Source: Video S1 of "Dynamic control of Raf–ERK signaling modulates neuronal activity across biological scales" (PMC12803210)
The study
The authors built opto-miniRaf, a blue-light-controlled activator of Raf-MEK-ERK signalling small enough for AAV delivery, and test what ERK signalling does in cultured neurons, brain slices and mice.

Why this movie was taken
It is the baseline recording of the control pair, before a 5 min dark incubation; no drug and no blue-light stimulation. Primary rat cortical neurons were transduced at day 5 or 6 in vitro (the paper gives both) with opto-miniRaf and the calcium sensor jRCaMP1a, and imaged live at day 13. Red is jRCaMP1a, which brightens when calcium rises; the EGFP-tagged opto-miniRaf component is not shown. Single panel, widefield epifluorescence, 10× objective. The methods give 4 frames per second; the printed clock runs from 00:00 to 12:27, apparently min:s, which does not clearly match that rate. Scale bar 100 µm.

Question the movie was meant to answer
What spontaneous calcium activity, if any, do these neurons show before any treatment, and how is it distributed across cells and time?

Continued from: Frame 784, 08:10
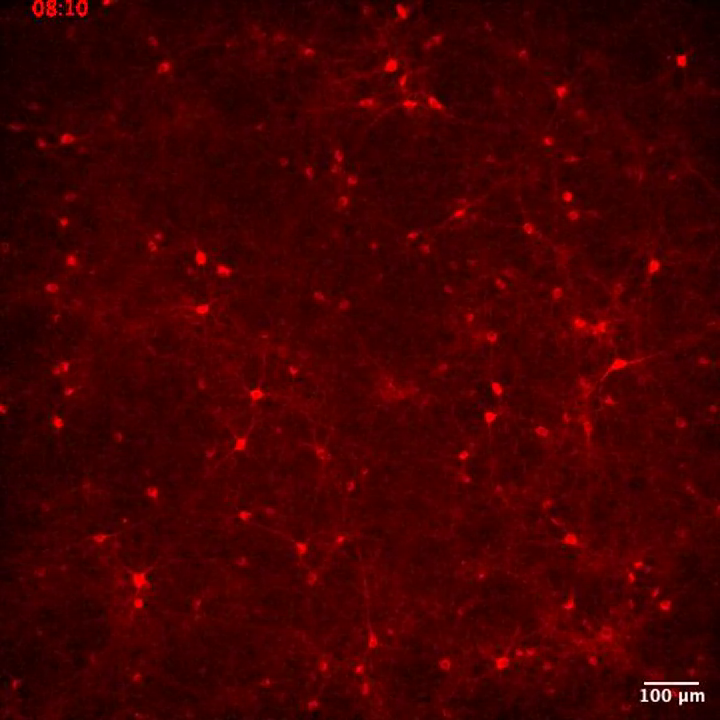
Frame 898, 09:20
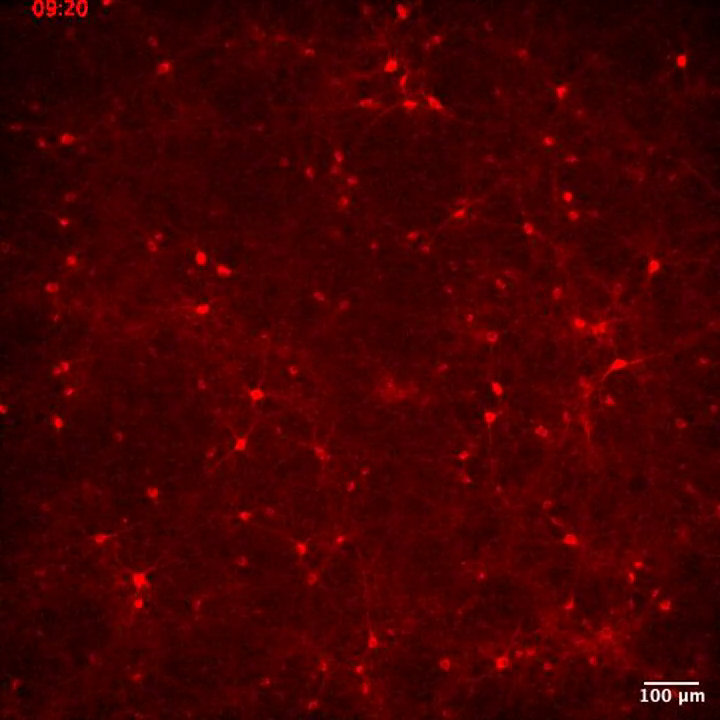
The neurons alternate between partial bursts and rest. A weak shared rise comes at 08:14. At 08:32 and again at 08:55, jRCaMP1a signal rises by more than 10% in about 26 and 35 of some 170 cell-body sites, but both rises are fairly even, so background light may contribute. The event at 08:37 is different. The long process near the lower edge brightens about 16% beyond its surroundings, and several somata beneath and beside it gain about 30 to 40%, together with a few distant cells, while the field as a whole hardly changes. Those somata then dim over two or three seconds.

This resembles the small-group activation at 06:45: excitation runs through a strongly linked subset without igniting the network, and the slower decay suggests longer firing in those cells than in the brief bursts. Its selectivity rules out a lamp flicker. By 09:20 the branched neuron right of the upper centre and a few dim somata are slightly weaker, which fits small focus changes and slow bleaching better than falling activity.

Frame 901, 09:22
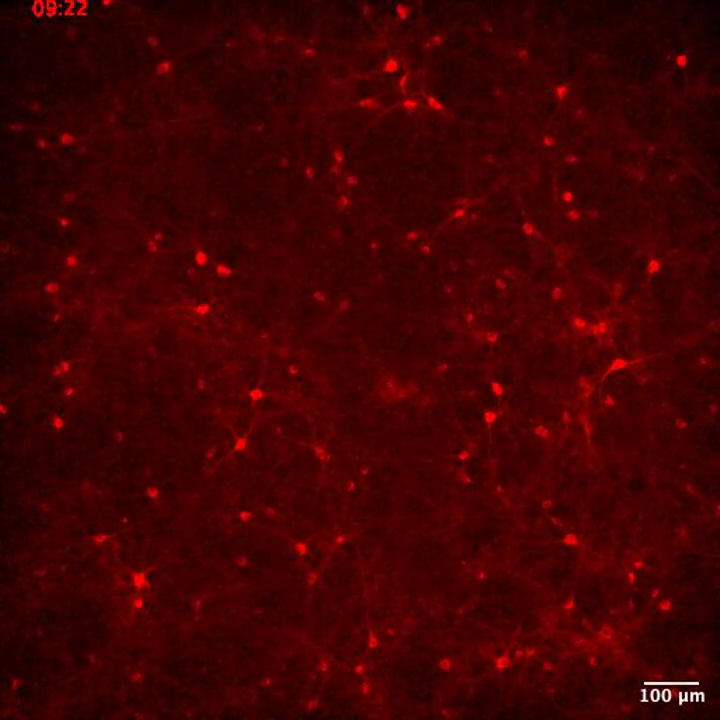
The neurons show no new calcium event over these two clock seconds. jRCaMP1a signal in the linked pair's dendrites, the large lower-left neuron and the long process near the lower edge stays nearly constant. A faint dimming of the left-hand mesh and a few weak somata is no larger than the usual frame-to-frame variation, so it is not evidence of a transient decaying.

These are successive frames, so a burst could hardly have gone unseen here. The cells are probably near resting calcium, with extrusion balancing small influx, although single spikes could fall below what this sensor shows at 10×.

Frame numbering puts successive frames about 0.6 clock seconds apart. If the stated 4 frames per second is right, the durations I gave earlier are about 2.5 times too long, and the abrupt ends of the bursts at 07:11 and 08:07 would be faster than the sensor should allow. The printed clock is easier to reconcile with the sensor's known decay.

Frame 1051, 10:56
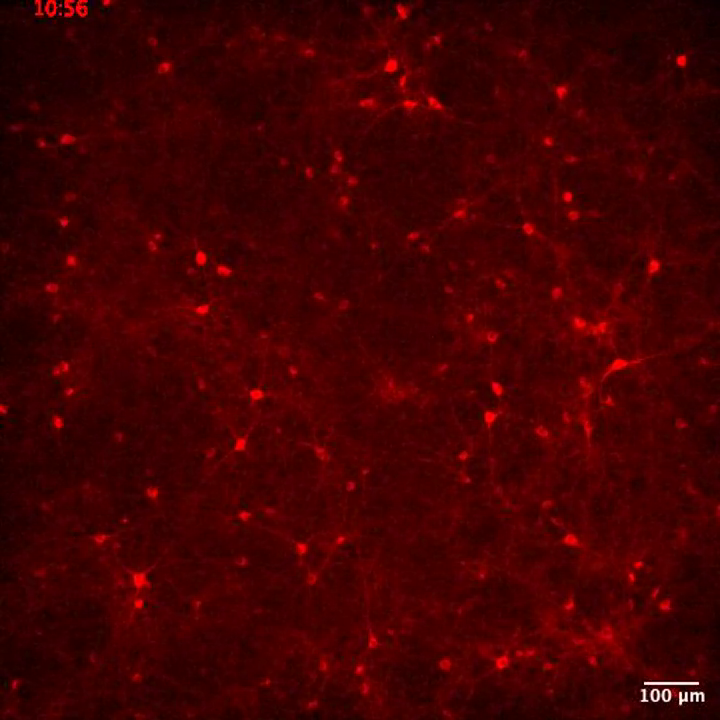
The neurons stay active, singly, in small groups and together. At 09:37 the faint soma above the large lower-left neuron rises by about 38% while its surroundings stay at rest, then fades through 15% to about 4% over the next two to three seconds. This is a clear single-cell transient. At 10:11 jRCaMP1a signal rises across the field, by more than 10% in about 50 of some 170 cell-body sites and most in the lower right, the right-hand cluster and along the left edge. A weaker shared rise follows at 10:45.

Between them, at 10:21, a subset fires without the mesh: the long process near the lower edge gains about 16% and four somata near the lower edge about 43 to 53%, decaying over some three seconds. The same group stood out at 06:45 and 08:37, so it is probably tightly coupled or shares a strong input. Its somata decay more slowly than in the network bursts, probably because they fire longer and admit more calcium. Between events the cells return to rest, apart from slow bleaching.

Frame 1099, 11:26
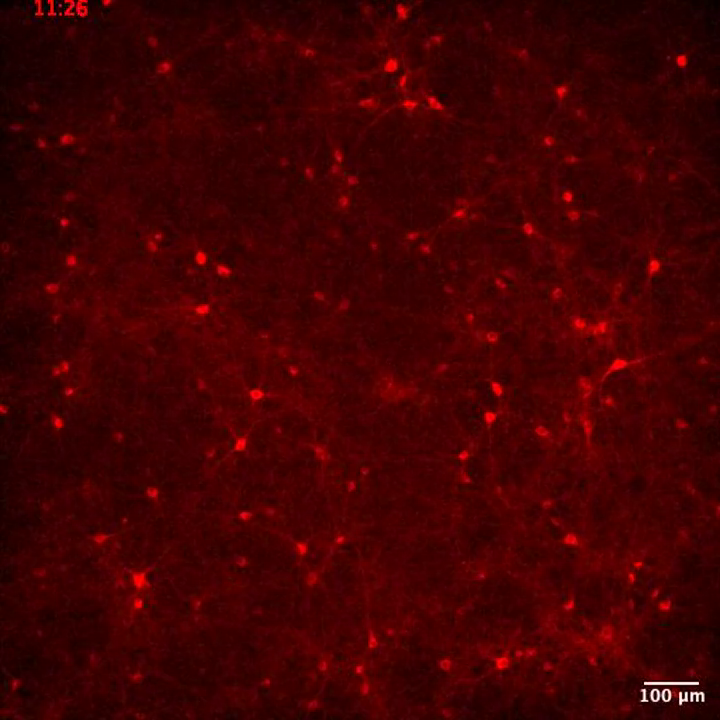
The neurons stay near rest apart from one weak shared rise at 11:01. There jRCaMP1a signal gains about 4% in a typical unsaturated cell body and more than 10% in only about 16 of some 170 sites, with the long process near the lower edge not standing out. It may be a small burst that failed to spread, but it is close to background variation. Most somata, the linked pair and the large lower-left neuron are otherwise nearly constant, as expected if pumps and exchangers keep up with small influx.

The curved process below the close pair, clear at 10:56, becomes fainter by about 11:11 and is hard to follow at 11:26, while the surrounding right-hand and lower-right mesh also dims slightly. Calcium transients here decay within a few seconds, so this gradual loss is a poor match. A nearby soma takes on a more ring-like outline over the same period, so slow focus drift is more likely, added to gradual bleaching. A quiet spell of this length falls within the uneven spacing of the earlier bursts.

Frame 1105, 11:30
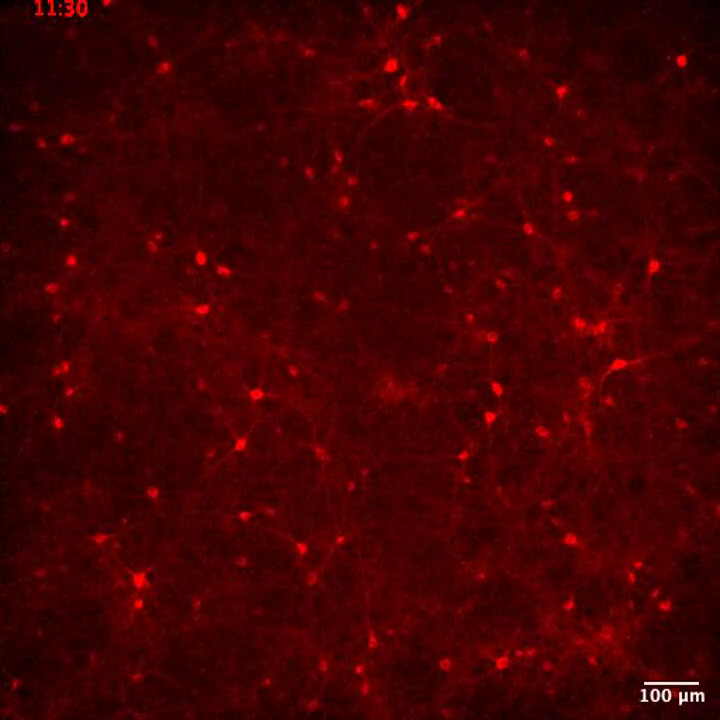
The neurons stay near resting calcium over these four clock seconds, with no shared transient and no soma rising on its own. jRCaMP1a signal in the linked pair, the large lower-left neuron, the upper cluster and the long process near the lower edge barely changes. Between about 11:27 and 11:29 the mesh in the centre and lower right dims slightly, while somata hold steady and the curved process below the close pair becomes a little easier to follow. Calcium clearance after a burst should lower dendrites and mesh together, so less out-of-focus haze explains this better. The process's partial return also argues against bleaching as the cause of its fading by 11:26, and fits the focus drift I suggested.

Samples here are only one to two seconds apart, so an event like the probable 04:19 burst should have left a trace. Scattered single spikes could still be too small to see.

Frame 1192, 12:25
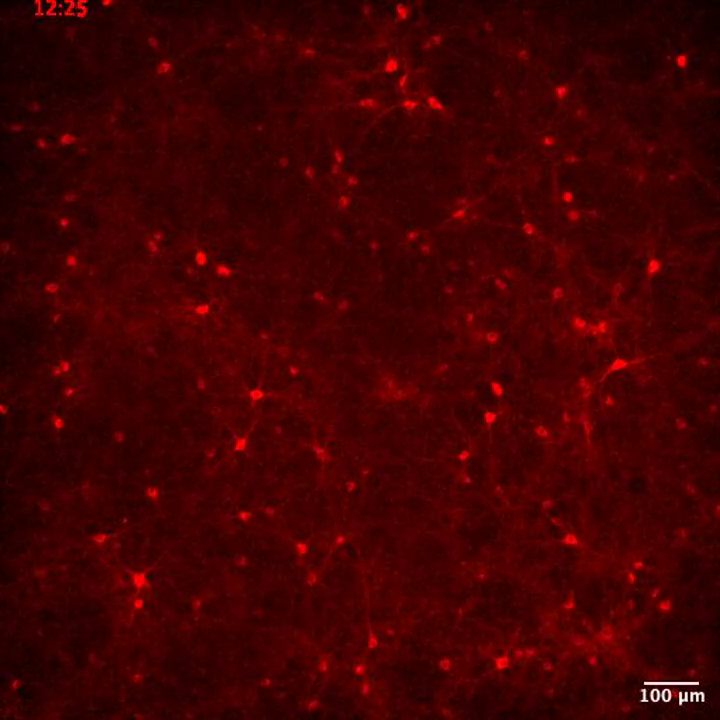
The neurons burst together three times, ending with one of the widest recruitments so far. At 11:52 about 19 of some 170 cell-body sites gain more than 10% in jRCaMP1a signal, and at 12:01 about 42 do. At 12:24 about 127 do, with a typical unsaturated cell body up by about 15%, the soma beside the large lower-left neuron by a third, the soma at the base of the long process by 30% and the process itself by 21% against 7% beside it. No cell falls. Recurrent glutamatergic excitation that reaches threshold in many cells would give such a rise, and the strong soma responses suggest spiking rather than dendritic input alone. By 12:25 most of the signal has gone.

The rise at 12:24 begins weakly about a second before its peak, perhaps because early cells recruit the rest, but no leader can be identified. A burst this large late in the recording shows that the network has not lost excitability, and that bleaching of the sensor by about a tenth has not hidden its activity. The slightly dimmer mesh at 12:25 is mainly the return to rest.

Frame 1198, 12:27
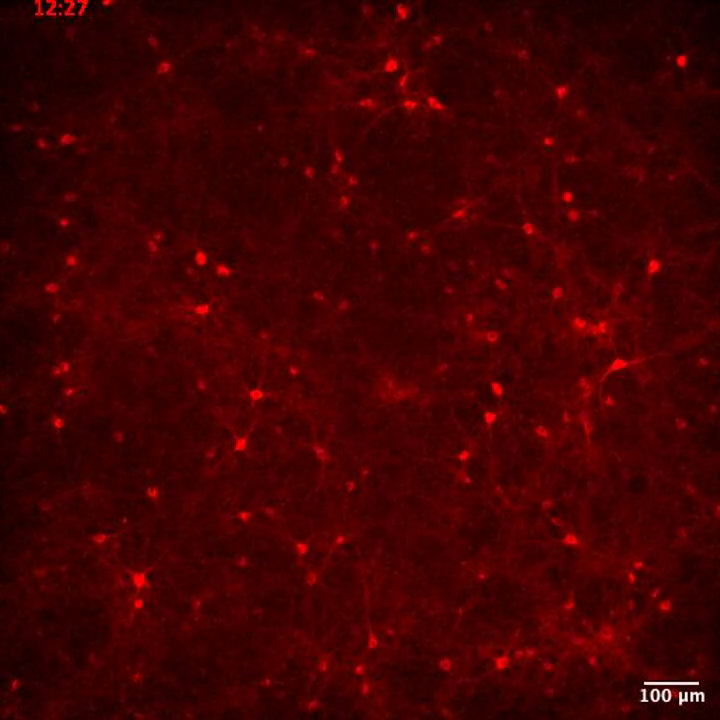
The neurons end the baseline back near resting calcium, with no shared transient and no soma rising on its own over these two clock seconds. The burst at 12:24 has been cleared, and jRCaMP1a signal in the linked pair, the large lower-left neuron, the upper cluster and the long process near the lower edge barely changes. The curved descending process of the bipolar right-hand neuron is better defined by 12:27 while its soma and neighbours hold steady, which fits focus better than calcium entry.

These are successive frames, so a large burst would have shown. Across the recording, the network has fired repeated brief bursts of very different sizes, with small-group and single-cell activity between them, and has returned to rest each time without progressive calcium loading. Recurrent excitation checked by inhibition, transmitter depletion or potassium currents could keep the bursts short and irregular. Single spikes may be too small to see, so the firing between bursts is probably underestimated.

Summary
Thirteen-day cortical cultures are usually wired by recurrent glutamatergic and inhibitory synapses. Firing or synaptic drive opens voltage-gated channels and NMDA receptors, pumps and exchangers clear the calcium, and jRCaMP1a reports a smoothed trace of it. These neurons were spontaneously active. They fired brief network bursts, separated by rest, throughout the recording.

The strongest bursts, at 02:02, 04:19, 05:14, 06:04, 07:11 and 12:24, each raised the signal by more than 10% in 70 to 127 of 174 cell-body sites spread over the field. They rose within about a second and were almost gone a second later. Many smaller ones came between, for example at 00:59, 03:31, 04:02, 05:30, 08:07, 10:11 and 12:01. Some events involved only a subset: the cell with the long process near the lower edge and its neighbours at 06:45, 08:37 and 10:21, and a single soma above the large lower-left neuron at 01:56, 05:17 and 09:37. Resting calcium did not visibly build up. Unsaturated cell bodies lost about 12% of their signal, probably by bleaching.

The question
The movie answers this largely. Before treatment the neurons showed synchronized, irregular bursts: about 28 rises, each with 25 or more of the 174 sites above 10%, in 12.5 clock minutes. That is about two per minute, with gaps from a few seconds to over a minute. The count depends on the threshold, and the weaker, more even rises could include illumination changes. The strong ones cannot be lamp flicker alone, because brightness explains only 3 to 25% of the difference between unsaturated cells and the same cells respond most each time; focus would dim some cells, and almost none fell. Participation varied from burst to burst. Burst origin, spike number and the true fraction of active cells remain unknown, because the rise falls within one or two frames, the brightest somata are clipped and single spikes may be invisible.

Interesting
1. Network bursts ended faster than small-group events. After about 1.2 clock seconds roughly 9% of a shared rise was left, against about half in some somata at 10:21. Short synchronized firing and longer firing in the small group would explain this, and the sensor's known off-rates allow the faster fall if the printed clock is right (PMC6422079). At 4 frames per second it would be too fast. Confidence is moderate. Timestamped raw frames with simultaneous patch recording would settle it.

2. One small group near the lower edge fired several times without the rest. It is probably strongly coupled or shares an input, and it may sometimes help to start bursts, but no leader was seen. I am fairly sure of the selective activity, unsure of its cause. Faster imaging, paired recording and AMPA- or GABA-A-receptor block would test this. In other rat cortical cultures AMPA receptors start bursts quickly and NMDA receptors maintain them (PMC6742722).

3. Somata differed widely in brightness, and their ranking stayed stable. This probably reflects expression or focus, but some cells could hold higher resting calcium. The brightest hardly changed during bursts because they were clipped, so they should not be read as silent. A co-expressed calcium-insensitive fluorophore, unsaturated imaging, and ionomycin and EGTA calibration would distinguish these. Whether basal ERK signalling or dark-state opto-miniRaf contributes to the bursting cannot be told from this movie; cells carrying the sensor alone would be the needed comparison.

